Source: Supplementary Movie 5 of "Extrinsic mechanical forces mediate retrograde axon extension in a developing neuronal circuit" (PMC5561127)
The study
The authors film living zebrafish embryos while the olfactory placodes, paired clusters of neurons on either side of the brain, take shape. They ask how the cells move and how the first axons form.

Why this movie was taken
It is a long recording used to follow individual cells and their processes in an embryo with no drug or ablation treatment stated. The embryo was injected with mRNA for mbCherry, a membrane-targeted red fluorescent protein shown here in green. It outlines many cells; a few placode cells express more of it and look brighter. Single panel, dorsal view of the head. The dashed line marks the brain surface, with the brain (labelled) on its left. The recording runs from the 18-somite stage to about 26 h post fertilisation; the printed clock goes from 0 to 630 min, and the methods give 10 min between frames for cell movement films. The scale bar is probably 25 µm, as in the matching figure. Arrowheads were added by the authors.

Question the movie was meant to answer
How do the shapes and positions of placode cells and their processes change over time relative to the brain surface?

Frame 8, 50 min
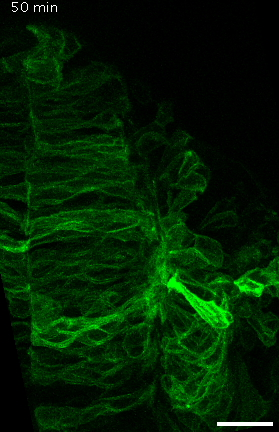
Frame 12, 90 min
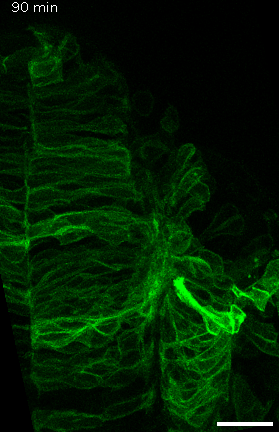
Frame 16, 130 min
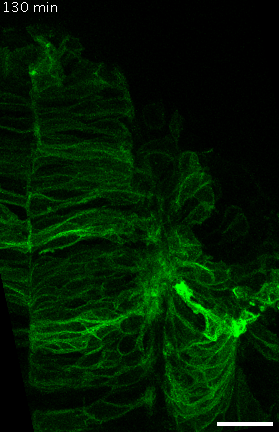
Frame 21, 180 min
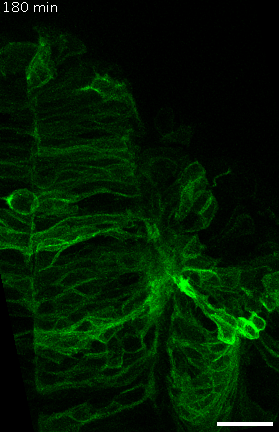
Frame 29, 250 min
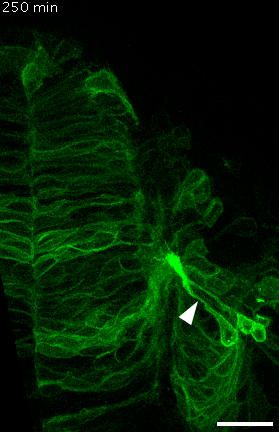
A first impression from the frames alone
Brain endfeet seem to gather at the future terminal site before the labelled tip moves there. At 90 to 180 min, basal processes from anterior and posterior brain neuroepithelial cells angle toward one fuzzy patch on the brain margin. Thin processes of the presumed eye also fan away from this corner. The bright placode tip then lies just behind and lateral to the patch. At 190 to 210 min a narrow protrusion runs into it, and the terminal stays there for the rest of the movie. This order, convergence first and tip second, goes slightly beyond the summary's suggestion. It could mean that brain endfeet mark, adhere to or mechanically define a docking site (inference). Optic stalk constriction, which pulls endfeet together at this kind of corner, is the main alternative.

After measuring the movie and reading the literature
Brain fibres do not gather before nose-cell tip
In one zebrafish embryo, a bright patch of brain-cell ends already lies beside a young nose neuron's tip at the start of the movie; the tip then backs away and returns further forward, so the idea that the patch forms first and the tip arrives afterwards is not supported.

The tests that would settle this cannot be run here: no recording before 18 somites, no separate labels, no z planes, no second embryo with endfeet and tips. What follows concerns one labelled tip in one embryo.

The first reader saw brain processes angling toward a patch at the corner of brain, placode and presumed eye, and proposed that they gather before the placode tip arrives, perhaps preparing a docking site.

The patch is real: about twice as bright as the brain interior in 19 of 19 frames before the tip's forward move, unlike margin regions on either side. The tilt is one-sided: posterior brain processes lean forward, anterior ones hardly lean.

The order is not supported. In frame 3 patch and tilt are present and the tip is 6 pixels (under 3 um) from the patch, as close as in 4 of 5 frames after its supposed arrival. It stays within 11 pixels in 9 of 9 frames up to frame 11, lies 12-21 pixels away in 10 of 10 frames from 12 to 21, then returns. Starting at 90 min, the reader saw a withdrawn tip coming back. Spikes are visible at the tip early on, but whether they touch the patch cannot be resolved, and my brightness test of contact failed its own control.

Some results favour the reader. The tip body really was separated from 90 to 180 min, and it settled about 11 um further forward than before. The patch just posterior to that place brightened beforehand. At the landing level itself there was no increase. Eye-side processes changed direction before the move, but shuffled angles scored nearly as well, so I withdraw a point focus there. A brain focus also moved with the measuring window.

Eye-stalk narrowing is published and could turn the eye-side processes; that is untested here. The 23 um projection may turn depth movement into apparent withdrawal, and a second labelled cell may have made the protrusion.

The source paper shows this tip beside the margin at time zero in Fig 3h, protrusions meeting in one bundle in Supplementary Fig 6 and static tips in Fig 9. It does not describe endfeet in the parts read. The nearest later paper reports that the brain's basement membrane opens as axons arrive; it neither shows nor excludes endfoot docking.

Seen: a standing patch and a tip that is near, withdraws and returns further forward. Untested: cause and mechanism. That gathering did not precede the tip's first approach within this movie is about 80% likely. What remains new is one unexplained forward move.

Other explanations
1. Docking site: endfeet define where the tip settles. For: patch predates the lasting forward position; posterior part brightens first; tip was separated at 90-180 min. Against: tip was equally near in frame 3; no brightening at the landing level; 1 tip, no separate labels. A patch that existed before the movie could still be a docking cue: about 0.1.
2. Eye/stalk constriction changes the corner. For: eye-side direction changes before the move; the optic cup/brain connection narrows at these stages (PMC6262791). Against: shuffled angles score nearly as well, no eye marker, brain angles steady. Cannot tell, about 0.4 for the eye-side change only.
3. Depth effect: 23 um maximum projection could create the patch overlap, or make a z move look like withdrawal and advance. PMC11666240 reports an entry point 10-20 um dorsal to the exit point. Cannot be excluded, about 0.4 as a contributor.
4. A second labelled cell made the 190 min protrusion. Two processes are visible from about frame 21. Cannot tell, about 0.3.

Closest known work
Nearest: PMC11666240 (opened), same circuit with live laminin imaging: gaps in the placode basement membrane near axon tips, dorsal growth between two membranes, and a brain entry point that opens as axons arrive. Same site and question; it images basement membrane, not endfeet, so it neither shows nor excludes endfoot docking.
PMC5561127 (source, opened): tips attached to the brain wall; endfeet not described in what I read.
PMC6362287 (opened): spinal sensory pioneers move along, then cross, a radial-glial boundary; different nerve.
PMC6262791 (opened): eye/brain connection narrows to the stalk; no olfactory axons in the passages read.
PMC5380436, PMC5110244 (abstracts only): basal shrinkage in the retina.
Left as new: only the unexplained withdrawal and forward move of 1 tip.

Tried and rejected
Linear angle regression for a focus: meaningless foci. First tip segmentation: merged patch and neighbouring cells. Brain line focus near the landing site: moved with window and null. Eye-fan point focus: nearly matched by shuffled angles, so the earlier claim of a sharpening focus is withdrawn. Brightness-path contact test: failed its positive control. Gap in a check lost the tip in frames 16-17 and 19-23; redone at three thresholds, where 150 and 170 still merged patch pixels in some early frames, so 190 is quoted.

